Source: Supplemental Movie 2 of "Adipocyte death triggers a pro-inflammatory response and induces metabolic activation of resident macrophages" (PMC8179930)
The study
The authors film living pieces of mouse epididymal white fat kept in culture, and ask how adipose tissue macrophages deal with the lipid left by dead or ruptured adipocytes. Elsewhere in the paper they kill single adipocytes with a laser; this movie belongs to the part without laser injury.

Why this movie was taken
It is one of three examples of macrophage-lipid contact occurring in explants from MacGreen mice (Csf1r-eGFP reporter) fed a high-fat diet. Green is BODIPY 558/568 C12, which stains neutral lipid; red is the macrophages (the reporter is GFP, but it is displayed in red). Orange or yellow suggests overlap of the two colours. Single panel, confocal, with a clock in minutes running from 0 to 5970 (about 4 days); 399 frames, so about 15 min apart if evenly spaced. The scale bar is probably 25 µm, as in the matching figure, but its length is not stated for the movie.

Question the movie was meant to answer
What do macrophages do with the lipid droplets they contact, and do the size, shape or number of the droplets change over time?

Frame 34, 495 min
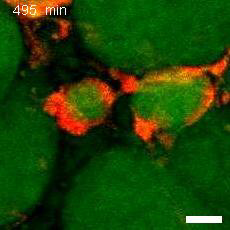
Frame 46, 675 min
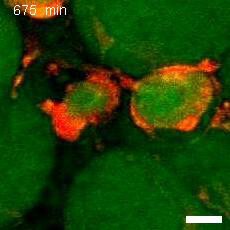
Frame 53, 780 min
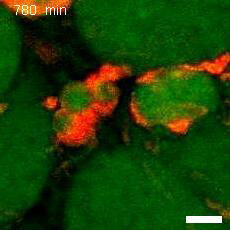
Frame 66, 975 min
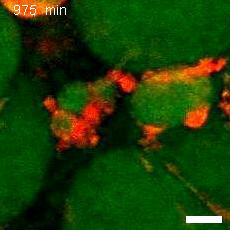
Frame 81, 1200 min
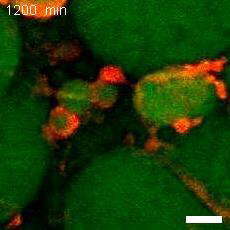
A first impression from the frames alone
Macrophages appear to split an unengulfed-size lipid body into three droplets within about 1.5 hours. Seen: one oval BODIPY body at 675 min lengthens, a reporter-positive bridge crosses it by 720, and three droplets are present from 750 and still there at 975. The new droplets and the main one flank the parent's former place. The collar had already become lopsided hours earlier (about 375 to 675 min), so asymmetric cytoplasm precedes the split. Established: dividing oil adds surface and needs work against surface tension. Inference: two or more macrophages squeeze or pinch the oil mechanically, as a step that turns a body too large to engulf into pieces that can be wrapped. The background does not describe active division of lipid without laser injury. Droplets hidden under the collar or drifting into the slice remain possible.

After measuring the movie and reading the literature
Macrophages split a fat droplet in three
In one event in cultured mouse fat, a leftover fat droplet wrapped by macrophages becomes three separate droplets within about an hour and a half, and the source paper already shows this same event and calls it fragmentation.

Tests the causal claim would need, and which cannot be run here: z-stacks through the split, a control with macrophages or actomyosin blocked, and membrane markers. So cause and mechanism are inference.

When a fat cell dies it leaves an oil remnant that may be too big for one macrophage to swallow. The first reader saw one remnant become three and proposed that macrophages cut it up.

The observation holds, for one body in one movie. For about nine hours there is one droplet about 21 µm across in a macrophage collar. It lengthens at 645-690 min, a reporter-positive septum isolates a north-east droplet by 720 min, and a south-west droplet appears by 750 min. The three, at first about 18, 13 and 12 µm, stay separate and can be followed for about two more days. Neighbouring adipocytes do not measurably shift.

Measurements against a clean split: the in-plane volume dips before it and scatters afterwards, and the main lumen loses no area when the second daughter appears. Droplets turning in from another plane therefore remain possible, though the south-west site had no extra green beforehand.

The best explanation is still fragmentation by the enclosing macrophages. Known precedents are myosin-driven squeezing of soft targets into dumbbells and enzymatic loosening by secreted lysosomes; nothing here chooses between them.

This is the paper's own result. Figure 1A asterisks this very body, labels the row 'fragmentation', and shows it at 12 h 15 min and 12 h 45 min. Results and Methods define the class, and the supplement says Movies 1-3 illustrate it. Even the small size is covered: Figure 1C has a few fragmentation points below 25 µm. The briefing withheld all this, so the first reader could not know.

One detail is not in the passages read. The pieces are not eaten straight away: bright rim on all three daughters falls to none at about 1320-1485 min and stays at 12% or less until about 1995 min, while reporter on the neighbouring remnant is undimmed. Two of the three are clearly re-covered by about 3435 min; the third hardly is. Fainter rim persists at a lower threshold, and cells out of plane would be missed, so this is a footnote for z-stacks.

None of the three other movies shows a clean split; Movie 3 shows a slower break-up that is not resolved. Verdict: real, correctly read in outline, already published by the authors.

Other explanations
(1) Pre-existing droplets of a cluster rotating into the slice (about 15-20%). For: the cluster moves, the south-west lumen appears within two frames, the main lumen loses no area then, and in-plane volume dips before the split. Against: stepwise septum, similar volume at frames 36 and 51, still neighbours, no prior green excess at the site. (2) Enzymatic loosening by secreted lysosomes (about 15% as main cause). For: known to release adipocyte pieces. Against: split within about an hour; no enzyme readout here. (3) Display, drift or focus-jump artefact (under 2%): a check. (4) Division inside one cell, possibly multinucleated, after uptake: not excluded, cell borders unresolved.

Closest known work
Nearest: PMC8179930 (opened): same movie, same event, same class; nothing of the main finding is left as new. What it leaves out is the stepwise timing and the bare interval. PMC4878183 (opened, passages): macrophages break pieces off dead adipocytes by extracellular lysosomal digestion and actin; enzymatic, not a visible split of one droplet. PMC8585483 (opened, passages): actin and myosin-II squeeze soft targets into dumbbells, also two macrophages on one target; gel particles that cannot be severed. PMC12848297 (opened, passages): lysosomal exocytosis in explants; passages found do not describe droplet fragmentation. PMC12716991 (abstract only): target tension decides trogocytosis or phagocytosis. PMC10023159 (abstract only): large exophers broken into small vesicles after engulfment in C. elegans.

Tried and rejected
Stage drift, duplicated frames and intensity step at the split: none found. Ratio segmentation misses small daughters because of reporter bleed-through; replaced by radial profiles from hand-set centres, which scatter by several µm. Volume conservation as proof: rejected (pre-split dip, scatter). My earlier wording that macrophages re-cover all three daughters: narrowed to 2 of 3 after a check. Reporter fading as the cause of the bare interval: not supported, neighbour undimmed. Positive control for rim coverage: the parent collar gives 0.73-1.00 at threshold 100. Searches returned no other live imaging of macrophages dividing one adipose lipid droplet.

